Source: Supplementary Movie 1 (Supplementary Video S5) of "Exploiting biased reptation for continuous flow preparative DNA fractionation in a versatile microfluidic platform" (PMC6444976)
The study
The authors fill a glass microchip, with a chamber 20 µm high, with agarose gel. They apply two electric fields of different strength, E1 and E2, alternately and roughly at right angles, and study how DNA fragments of 0.5 to 10 kbp travel through the gel.

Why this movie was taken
It is a close-up of purified 10 kbp DNA in 1.2% agarose while the field alternates between E1 (59.5 V/cm) and E2 (24.6 V/cm). There are no cells. The DNA carries the intercalating dye YOYO-1, so brightness in the single grey fluorescence panel reports DNA. Exposure time is 0.15 s, and the stated precision of the orientation time is ±0.15 s. Scale bar 20 µm. The film opens with a text card. The card gives a switching frequency of 0.016 Hz, but the last frame is labelled f = 2 Hz, E1 = 59.5 V/cm; whether several frequencies are shown is unsure, so read the label in each frame. No clock is known.

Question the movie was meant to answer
How do the DNA molecules look and move in each field, and what happens, and how fast, when the field is switched?

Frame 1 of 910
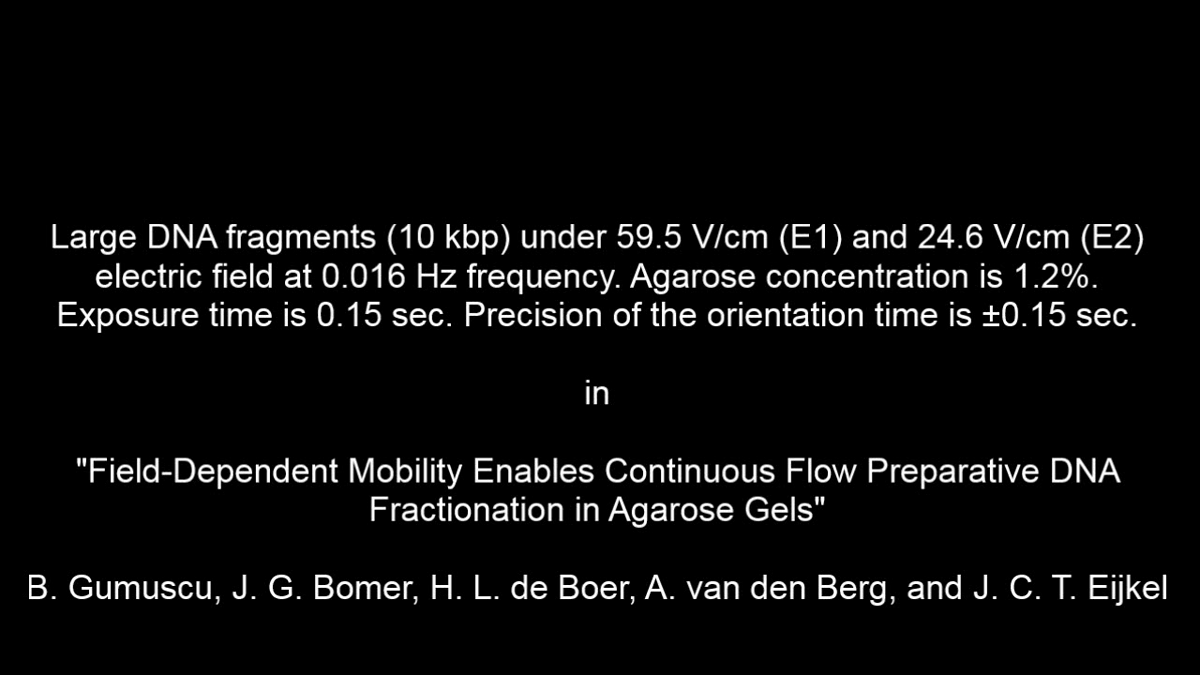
The system is a polymer being driven through a mesh. Each 10 kbp DNA molecule is a negatively charged chain about 3.4 µm long when fully extended, somewhat longer with YOYO-1 intercalated, and it is pulled toward the anode through 1.2% agarose. From other work, the pores of such a gel are roughly 100 to 200 nm wide, smaller than the relaxed coil of this DNA, so the chain cannot pass as a free ball. It threads end-first between the fibres (reptation), often catching on one, stretching and slipping off. A stronger field biases and stretches the chain along its direction, so mobility rises with field strength for long DNA, which is the dependence the authors' separation relies on.

The experiment asks whether the molecules look and travel differently in E1 (59.5 V/cm) and E2 (24.6 V/cm), and how fast a chain aligned with one field re-threads along the other. At the card's 0.016 Hz, a full cycle lasts about 62 s, probably far longer than reorientation, so each field should have time to set its own steady motion. The 0.15 s exposure limits how finely the turn can be timed.

This frame is only the text card; no DNA is visible, so its starting state is still unknown.

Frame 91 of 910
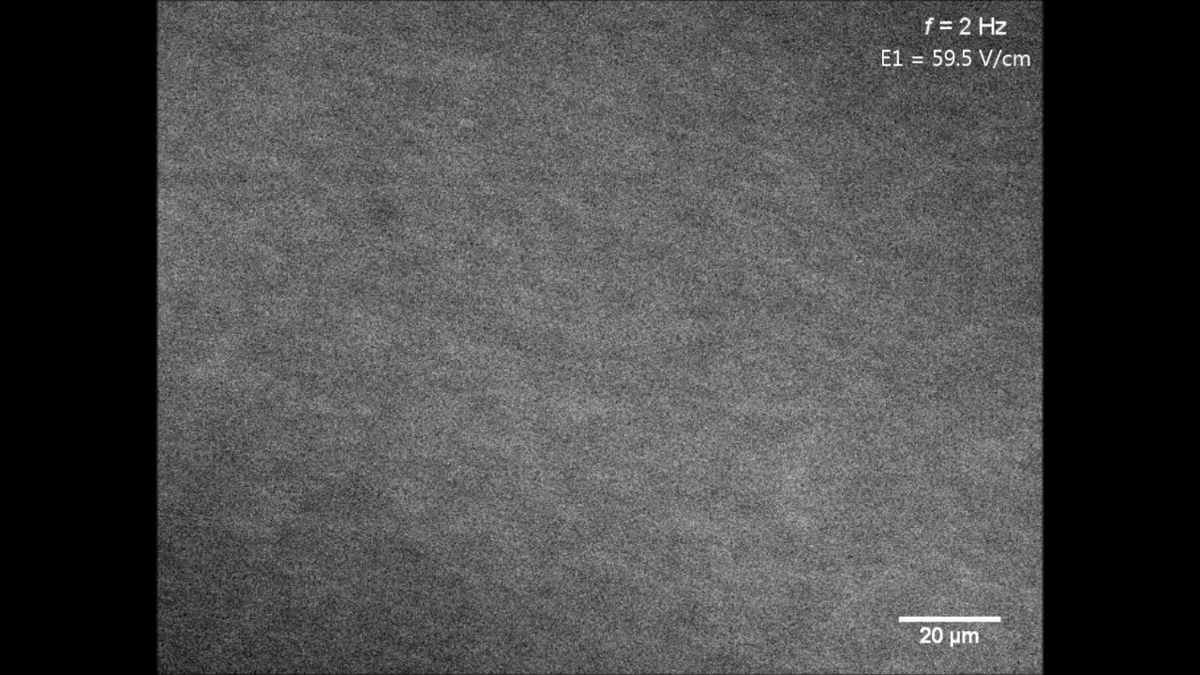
The DNA is now in view under the stronger field, E1, and it forms a crowded population in the gel rather than well-separated chains. YOYO-1 fluorescence is a grainy haze with faint, roughly parallel streaks, typically several micrometres long, suggesting that many molecules share one axis of travel. The streaks are probably chains drawn out along the field, motion during the 0.15 s exposure, or both. An extended chain is about 3.4 µm long, and up to roughly a third longer if fully loaded with YOYO-1 (PMC3799460), so threading by even one chain length per exposure would hide its shape. Overlapping molecules through the gel depth would add to the haze. One view still cannot show direction or speed.

My earlier timing needs a caveat: this frame is labelled 2 Hz, not 0.016 Hz. If that is right, a cycle lasts 0.5 s, so each field may act for only about 0.25 s, leaving little time for steady motion and letting one exposure span a switch.

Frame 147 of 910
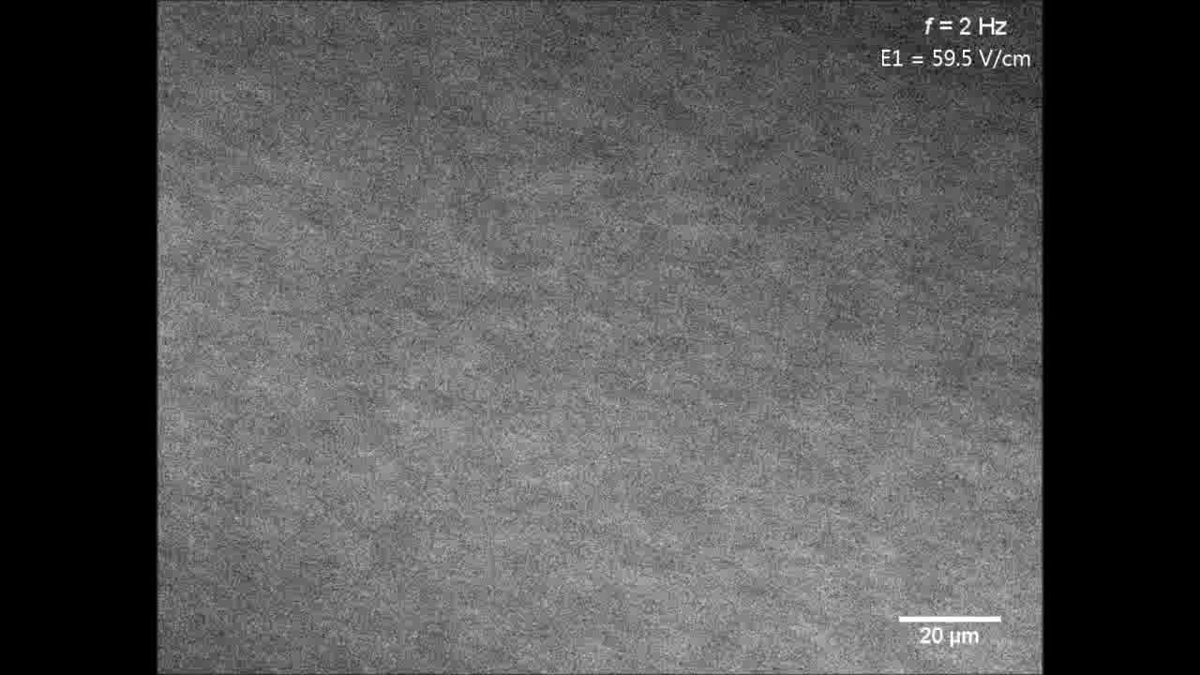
The DNA streams through the gel along its streaks under E1, toward the left side of the view, which is the exit side. The fine streaks move together from view to view by about 2.4 µm per movie frame, within a degree or two of their own slant. This is what chains threading along one axis would do, rather than chains held on gel fibres. The pattern looks different in widely spaced views because it is carried onward and slowly loses its identity. A brief stretch at frames 121–127 shows doubled steps, more likely skipped exposures than a burst of speed.

A DNA-poor corner also fills steadily until its YOYO-1 signal nearly matches its surroundings, while the far side dims slightly. Uneven illumination should stay fixed, so the likeliest cause is a richer supply of DNA reaching the paths that cross this corner. The change is far slower than the stream itself and is not a measure of its speed.

Single chains remain unresolved and no reorientation is visible. The steady motion makes my earlier suggestion of 0.25 s pulses look doubtful.

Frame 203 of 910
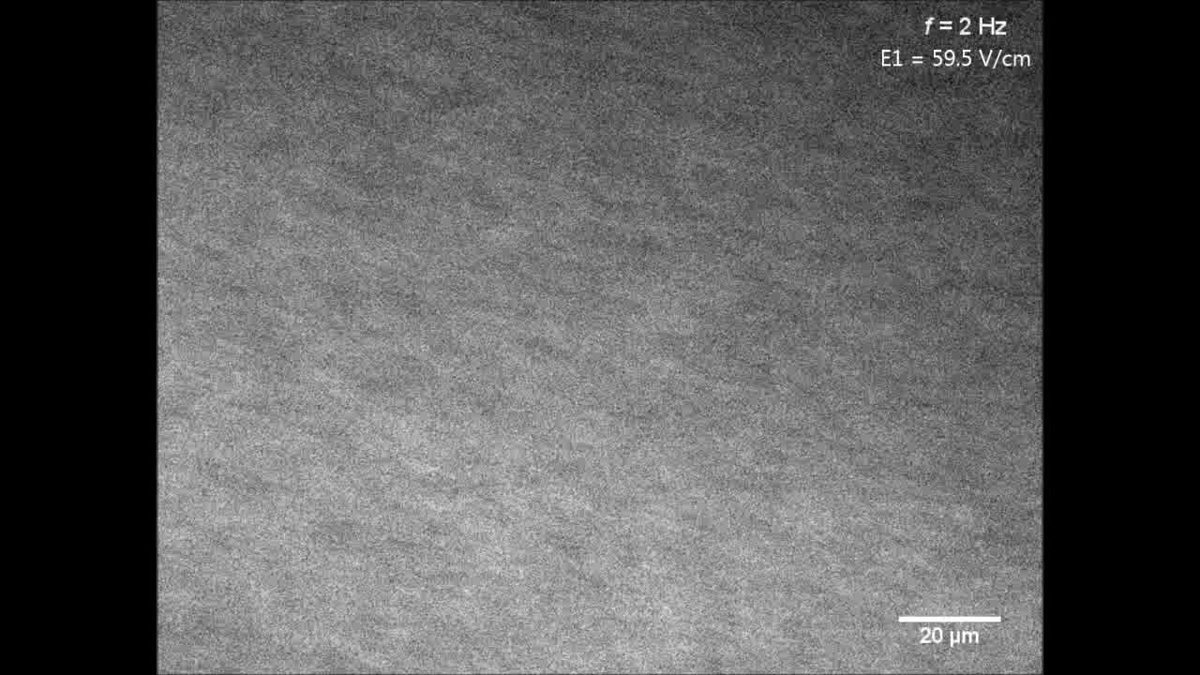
The DNA population keeps streaming along its streaks under E1, at an unchanged 2.4 µm or so per movie frame toward the exit side, while the supply of DNA across the field changes. The corner that was poor in DNA fills gradually, without a jump, and goes from dimmer than the middle of the field to one of its brightest regions. The opposite corner, on the entry side, dims slightly. Bleaching could dim YOYO-1 but would not brighten a corner.

This shift lies largely across the streaks, so it is not the path of the chains, which show no comparable sideways drift. At the measured pace a chain travels about 130 µm in these 56 frames, most of the width of the field, so each view contains largely new DNA. The best reading is that neighbouring paths carry different amounts of DNA and that this upstream unevenness changes slowly.

The steady axis and speed argue against hidden pulses of E2, and no turn toward a second axis is visible. Reorientation remains untested.

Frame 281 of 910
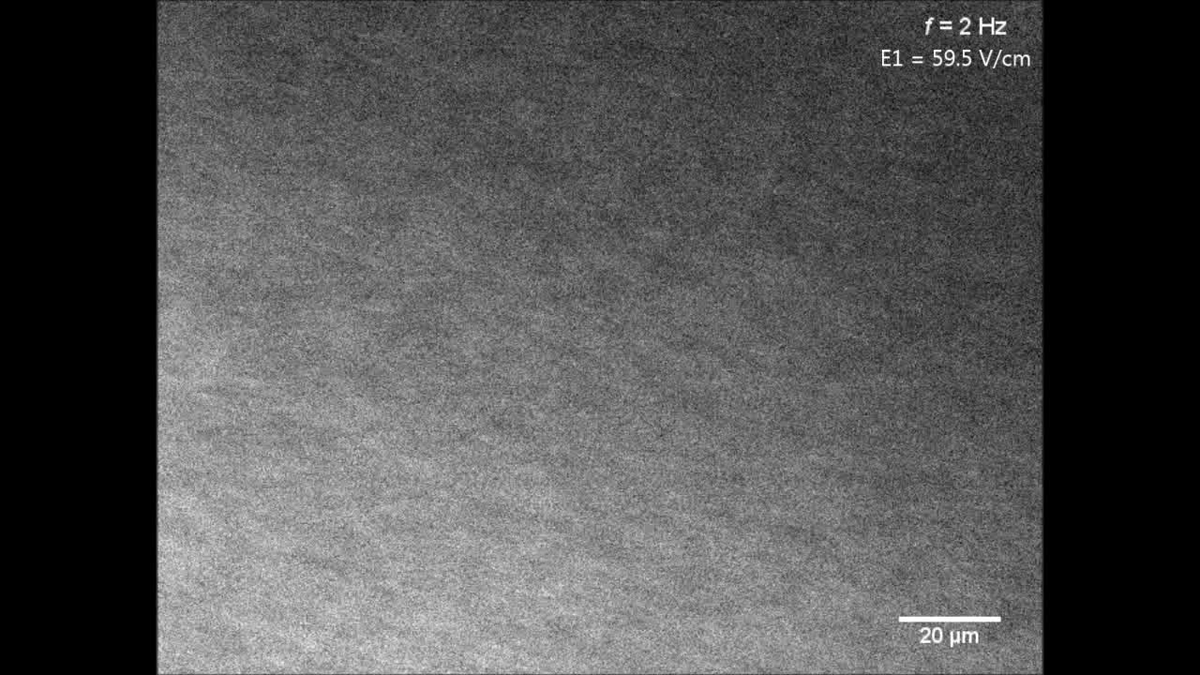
The DNA is still streaming along its streaks under E1, at about 2.5 µm per movie frame, but less of it now enters from the side it comes from. The DNA-poor region grows gradually out of the entry-side corner opposite the one that filled, spreading past the middle of the field, while the filled corner stays rich and the gradient steepens. Chains cross much of the field within this interval, so the slow spread reports thinning supply on those paths rather than a front moving at chain speed.

Bleaching alone explains this poorly, because the loss starts where DNA has just entered. A slow change in illumination or focus is harder to exclude.

The streaks keep their shallow slant and are carried along it, so chains are probably still threading along one axis while the stream thins. With fewer overlapping molecules, single chains might have become visible, but none can be separated from its neighbours. No turn occurs, so reorientation remains untested.

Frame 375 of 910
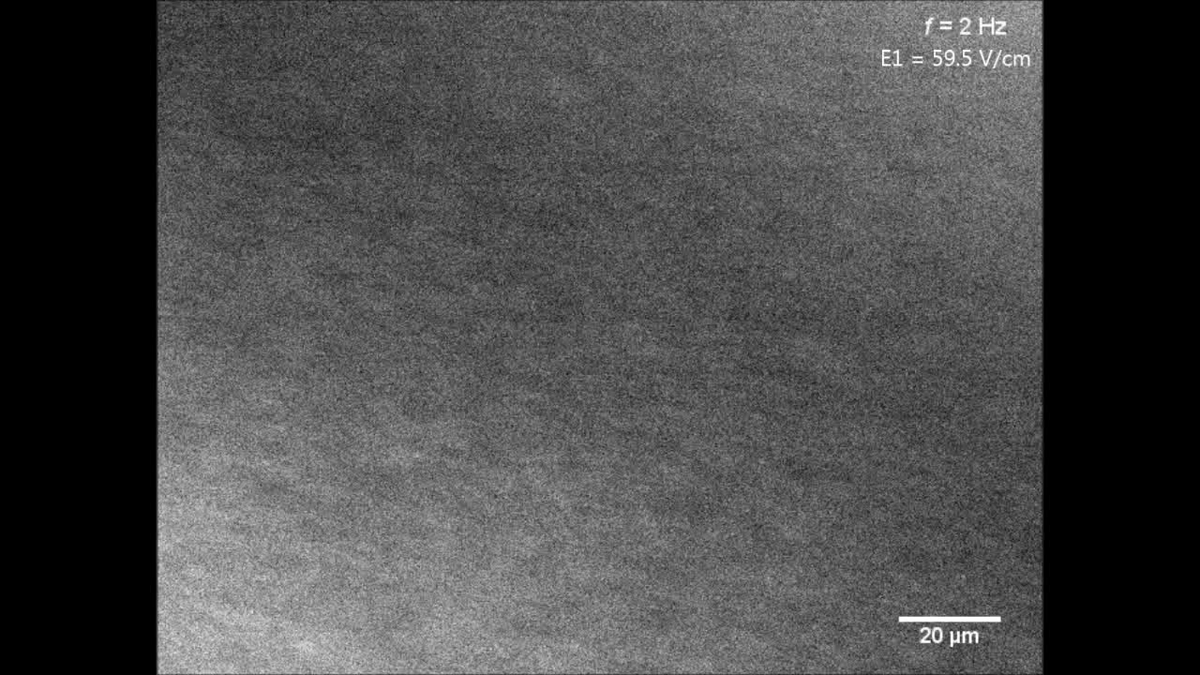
The DNA stream under E1 carries alternating rich and poor zones, with the chains still moving along the streaks at about 2.4 µm per movie frame. YOYO-1 signal first keeps falling across the middle of the field. From roughly frame 300 the corner that emptied earlier starts to recover, and a new DNA-rich zone enters there and spreads inward. The poor zone is left as an oblique trough across the field, while the older rich zone weakens and shrinks toward the opposite corner. What followed the first rich zone was therefore a gap, not the end of the DNA.

A dip followed by recovery rules out bleaching alone and makes slow drift in illumination or focus less likely. Uneven loading probably suffices to explain it; field-driven clustering is a more speculative cause.

The zones shift mainly sideways to the stream and much more slowly than the chains move, so they probably map how much DNA each path receives rather than where single chains go. No turn is visible, and reorientation remains untested.

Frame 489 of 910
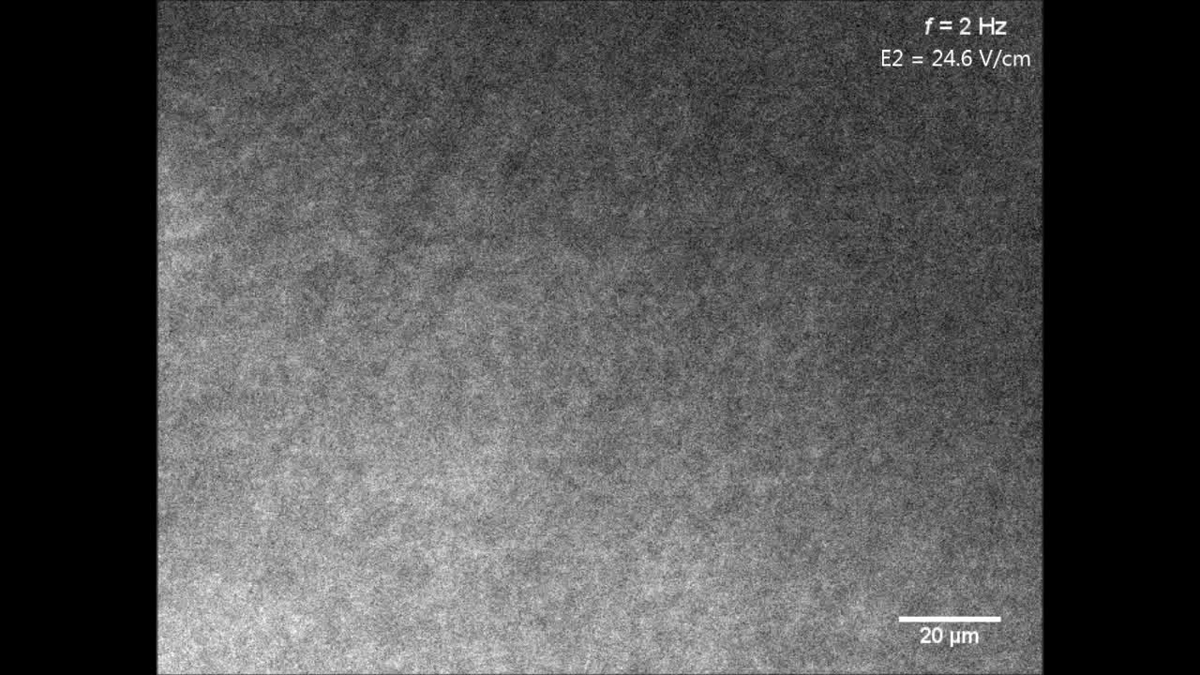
The DNA responds to the switch to E2 by slowing about sixfold and turning onto a new axis. The shallow YOYO-1 streaks are still present at frame 387 and have become mottled grain at frame 389, because slower motion removes most of the smear and chains may also lose their alignment. The direction of drift lags behind: at 389–391 it has turned only about 30 degrees from the E1 path, passes through 60 and then 90 degrees over the next few frames, and comes close to its final course by about frame 401, settling roughly 110 degrees from E1. Speed dips to about 0.3 µm per movie frame during the turn, then steadies near 0.4. Chains probably have to pull out of their old paths and re-thread, though a gradual fall of the E1 voltage would look similar.

The rich zone that had just entered withdraws toward its corner and leaves there, while the opposite one spreads back across the field, both as this drift predicts. A response tied to the field change strongly supports electrophoretic transport over drifting illumination. Single chains remain unresolved.

The label follows the switch, and so long a steady E1 phase cannot fit into 0.25 s at 0.15 s exposure, so a slow cycle such as 0.016 Hz is likelier than 2 Hz.

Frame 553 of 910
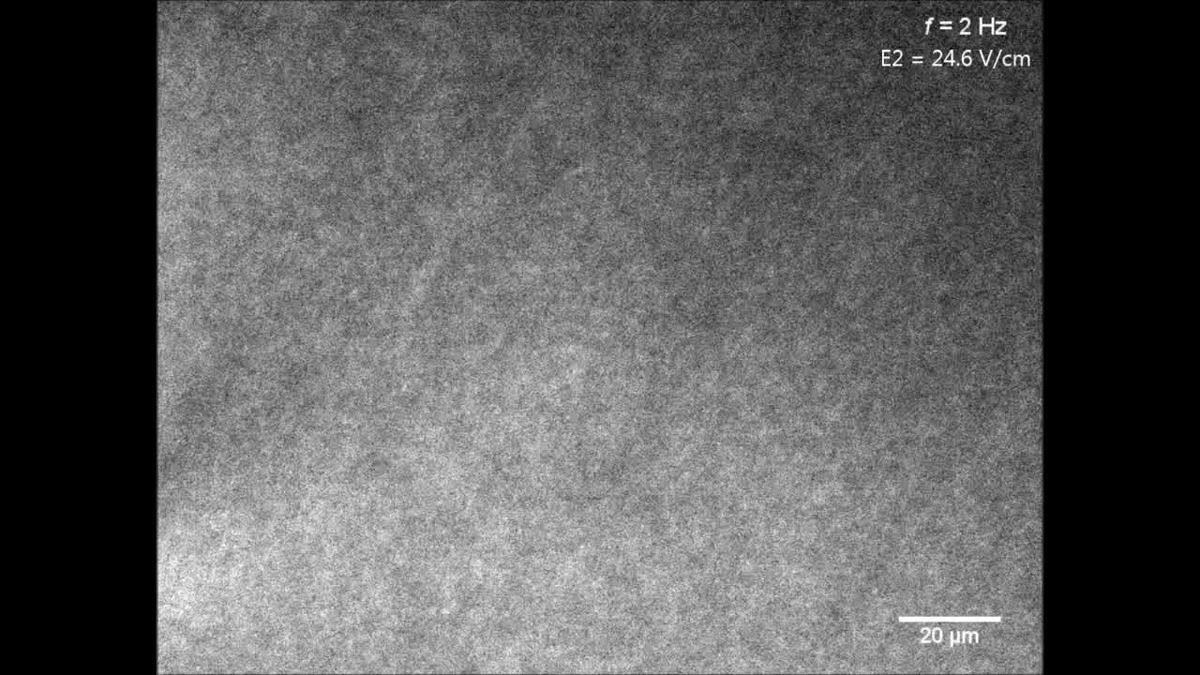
The DNA keeps migrating under E2, in a steady but slow phase of about 0.4 µm per movie frame, with its direction settled along the new oblique axis. The rich zone spreads gradually toward the depleted corner, and YOYO-1 signal rises through the middle and lower right of the field. A narrow DNA-poor wedge also develops at the left edge, between the brightest corner and the DNA above it, so the rich zone is itself uneven. Local gain beside local loss again favours transport over bleaching or a uniform lamp change.

The mottled grain is carried along as a recognisable pattern for ten frames or more, so it is made of DNA, probably overlapping molecules or groups of them, and not just camera noise. It is only slightly longer along the drift than across it, unlike the E1 streaks. This fits chains threading at lower speed, with less smear per exposure, but partly relaxed coils would also look grainy. No further switch occurs, and single chains remain unresolved.

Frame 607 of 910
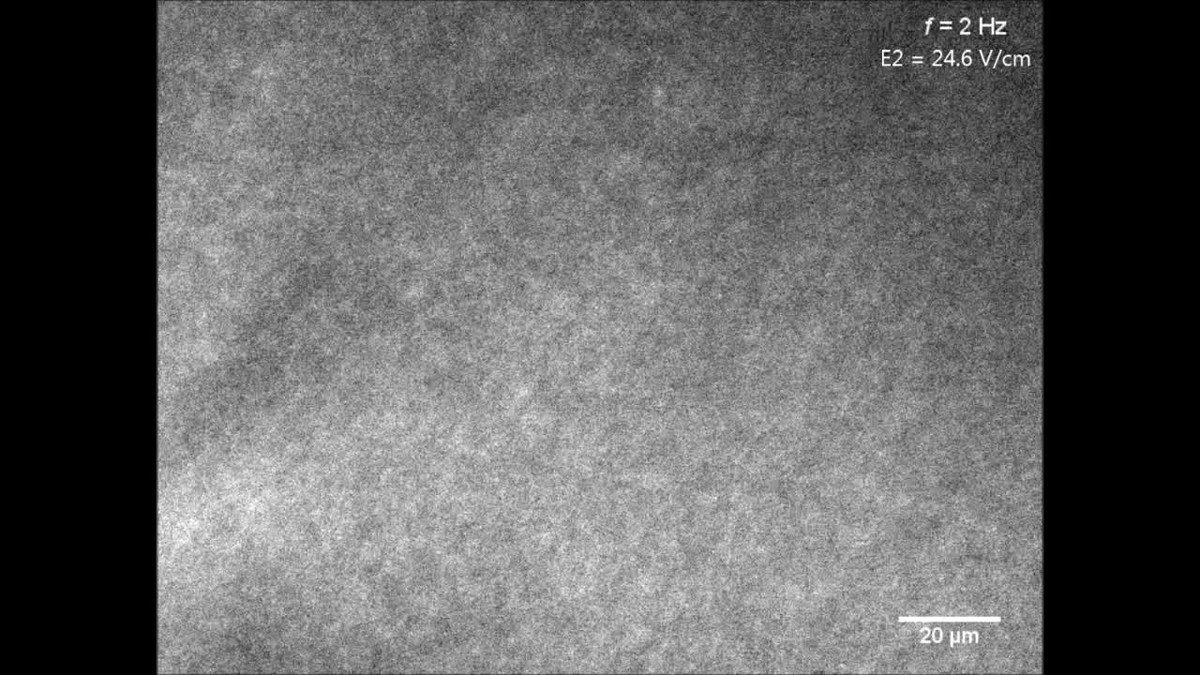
The DNA population drifts steadily under E2, and its unevenness confirms the direction. The DNA-poor wedge advances inward from the edge, and the rich patch beside it moves the same way, both by very roughly 20 µm, while a new poor zone opens behind the patch. Gain ahead and loss behind mean that the pattern is carried along as a unit, toward the corner depleted of DNA, which also brightens somewhat. The wedge stays elongated close to its direction of travel, so chains are probably threading along this axis, with no sudden change in pace.

The fine grain and the broad pattern drift together, at about 0.4 µm per movie frame, so here the moving zones do report the motion of the DNA itself. Smear within one exposure is then far shorter than an extended chain, so overlap of many molecules through the gel, rather than blur, probably hides their shapes. No switch occurs.

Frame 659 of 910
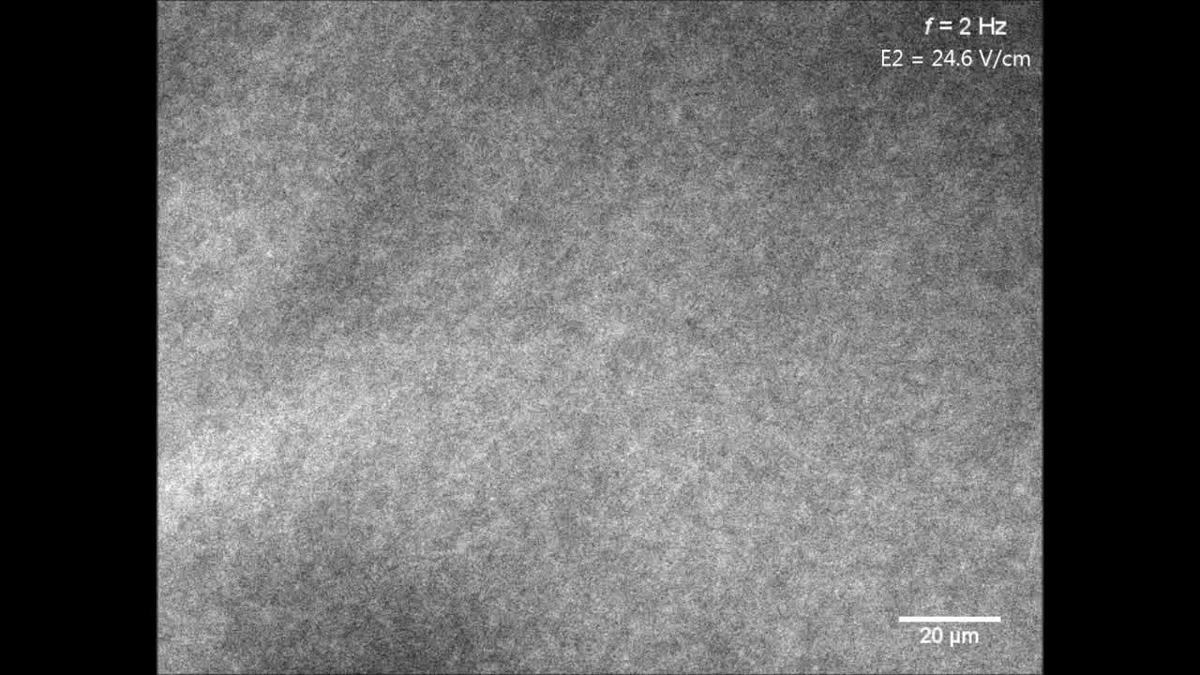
The DNA keeps drifting under E2 at an apparently steady pace, carrying its uneven pattern toward the depleted corner. The DNA-poor wedge moves roughly another 20 µm and separates from the edge it entered by, as DNA fills in behind its trailing tip. The rich patch lengthens inward into an oblique ridge, and the second poor zone behind it grows and advances. The rate is again about 0.4 µm per movie frame, with no gradual speeding up or slowing, as expected if chains long past their turn are threading at a roughly constant average mobility.

The wedge keeps its identity but becomes somewhat fainter and less sharply bounded. Its edges are probably blurring because chains catch on gel fibres for different times and so spread apart, although DNA passing above or below it could also lower the contrast.

The mottled grain persists, single chains remain unresolved, and no switch back to E1 occurs.

